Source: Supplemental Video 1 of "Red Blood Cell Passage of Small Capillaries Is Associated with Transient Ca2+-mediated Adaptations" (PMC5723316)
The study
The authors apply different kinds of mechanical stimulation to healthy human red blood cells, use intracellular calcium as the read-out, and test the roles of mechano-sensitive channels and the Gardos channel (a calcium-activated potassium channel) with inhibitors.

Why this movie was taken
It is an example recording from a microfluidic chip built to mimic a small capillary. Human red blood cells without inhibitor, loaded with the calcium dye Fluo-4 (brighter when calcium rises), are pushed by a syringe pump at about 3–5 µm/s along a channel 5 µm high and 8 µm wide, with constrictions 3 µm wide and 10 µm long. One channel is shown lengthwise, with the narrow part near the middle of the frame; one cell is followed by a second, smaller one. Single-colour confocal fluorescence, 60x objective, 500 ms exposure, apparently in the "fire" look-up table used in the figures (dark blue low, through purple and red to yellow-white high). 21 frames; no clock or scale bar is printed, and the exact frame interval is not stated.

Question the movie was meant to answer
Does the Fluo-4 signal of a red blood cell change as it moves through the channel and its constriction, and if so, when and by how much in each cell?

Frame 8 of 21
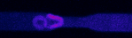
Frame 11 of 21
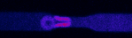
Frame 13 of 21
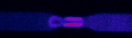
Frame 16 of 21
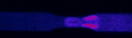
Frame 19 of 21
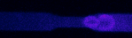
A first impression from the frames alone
The leader's Fluo-4 signal strengthens during confinement, holds a plateau and is lost within about two frames of release. Seen: both flank bands strengthen from frames 8 to 11, stay strong to frame 16, fade in frame 17 and are nearly gone by frames 18-19. Established: stretch-opened channels such as Piezo1 can admit calcium, and the membrane pump removes it. Inference: this is the candidate transient calcium response, tied to confinement rather than to flow in the wide channel. My earlier note found the signal summed over the cell in frames 14-16 close to frame 1, so folding could explain most of it. One point against pure folding is that a resting rim is already about 2.5 µm thick; in a thin optical section, stacking more cytoplasm should add little. The section thickness therefore decides the reading.

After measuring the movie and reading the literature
Squeezed red cell brightens without more total light
In one movie, a red blood cell squeezed through a narrow channel looks about a quarter brighter per unit area and dims on release, but its summed signal does not rise, so folding into a smaller outline is enough to explain the brightening and a burst of calcium is neither shown nor ruled out.

What is missing comes first: no inert dye, calcium-free medium or inhibited passage exists for this chip experiment, so the cause of the signal cannot be settled here. I have one movie and two cells.

Red cells fold to enter gaps narrower than themselves, and stretch may open channels that admit calcium. Here the larger, leading cell arrives as a ring, folds into two flank bands, passes the gap and re-rounds. The first reader saw the bands strengthen, hold and vanish on release, and proposed a calcium transient.

The brightness pattern is real. The brightest pixels rise from 65 in frame 7 to 81 in frame 16 and fall to 54 by frame 18. But they had already risen from 54 to 66 in frames 1-4, before any squeeze.

The useful test is whether the cell as a whole emits more. In 2 of 2 cells it does not. The leader's mean is up 1.24-fold while its outline shrinks to 0.74, and its summed signal is 0.91 of before; the follower's sum is 1.01. The sum of both cells, needing no dividing line, is flat through frames 8-15. Five thresholds agree.

A thin optical slice could hide a true rise, so I modelled folding of a cell with constant dye. In 36 of 1008 settings it reproduced the peak, sum and area together; with dye brightness raised 1.25- or 1.5-fold, none did. Folding is therefore sufficient. The model is permissive, though: other focus positions give very different sums, and none of the matches has a resting centre as dark as the movie's. A calcium contribution is not excluded.

Position also matters. Background doubles from left to right and is fixed in the image, and in Video 2 a stuck cell brightens in steps when the field shifts. The leader's fall after release is 0.62 with full background subtraction and about 0.94 without. Folding does not predict the former, and uneven light does not explain why the follower escapes it.

The paper already plots this transient as mean F/F0, for a similar cell and for 52 cells (Figure 3; Methods). Its inert-dye control was for pipette touching, and its inhibitor run clogged. Figure 6 presents the channel hypothesis. The nearest dispute, PMC11745357, reports Fluo-4 increases after slits even without calcium, in another geometry.

Conclusion: the observation is largely right and already published. The calcium reading is not established by this movie; folding is the likelier main cause (about 65%). Extending that to the 52 published cells is untested.

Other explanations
1. CALCIUM ENTRY DURING CONFINEMENT (about 20% as main cause; a contribution is not excluded).
For: timing follows confinement; GsMTx-4 blocks the swelling and pipette responses in this paper; a thin or off-centre section could hide a real rise.
Against: no summed rise in 2 of 2 cells; the loss is as fast as re-rounding; the pipette response in the same paper is slower and sustained, median about 1.13 (Figure 2); no model match with extra dye brightness (coarse).

2. WATER LOSS CONCENTRATING THE DYE (about 5% as main cause).
For: a phase-imaging constriction study infers water loss (PMC6885519).
Against: it is not needed for a 26% smaller outline with a flat sum; it could contribute.

3. UNEVEN FIELD OR FOCUS (likely contributor; about 10% as main cause).
For: background doubles left to right and is fixed in the image, agreeing closely before and after the cells pass at most of the few positions where both exist. In Video 2 a stuck cell stepped from mean 101-104 to 119 to 130 when the field shifted and was steady between shifts. Scaling the leader's peak by a linear background fit removes the f1-4 rise (60, 62, 62, 64) and any clear confined rise (55-63).
Against: the same scaling deepens the leader's exit drop (to 32-35) while the follower stays almost level after f16, so one smooth field does not explain both.

4. SEGMENTATION, OVERLAP, CLIPPING: rejected as sole cause.

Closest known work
Nearest: PMC5723316 (the source, opened). Same observation, plotted for 52 cells and read as calcium entry. It differs only in lacking an area-independent measure or an inert-dye control in the constriction. What is left as new: in this one movie the summed signal does not rise.

PMC11745357 (reply by Moreau et al. 2025, opened): a Fluo-4 increase after 0.8 µm slits, with a similar trend without calcium or with calcium plus GsMTx-4, on statistics the authors call limited. Same: a Fluo-4 rise with squeezing need not be Piezo1 entry. Differs: measured after against before, not inside the gap; passage under 100 ms; no folding argument. The original paper (PMC10622898) and the Kaestner letter (tried as PMC11745329) could not be opened.

PMC6885519 (passages opened): optical volume changes in constrictions read as water loss; no calcium dye.

PMC8964638 and PMC11217425 (passages opened): calcium-dye rise in aspirated red cells; different geometry. The first warns that drifting out of focus makes the dye intensity inaccurate.

PMC4456639, PMC6190292 (search results only): Piezo1-dependent calcium entry on stretch; darkening of red cells in a long constriction.

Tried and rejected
Clipping and duplicate frames: none. A dye front carried with the medium: not supported. Single-threshold artefact: rejected. Dividing error where the cells touch (f8-11) is real: the leader's apparent sum dips to about 6000 and the follower's rises to about 3900, so I used the combined sum and f12-15. Linear flat-field scaling was tried but leaves the two cells inconsistent after exit, so it is not adopted. Video 2 failed as a positive control for a true signal rise, because its stuck cell brightens in steps with field shifts; the summed measure therefore has no independent positive control. The first folding model was too narrow in focus and height, so I widened it. Areas in Figure 3Ba were compared only by eye.

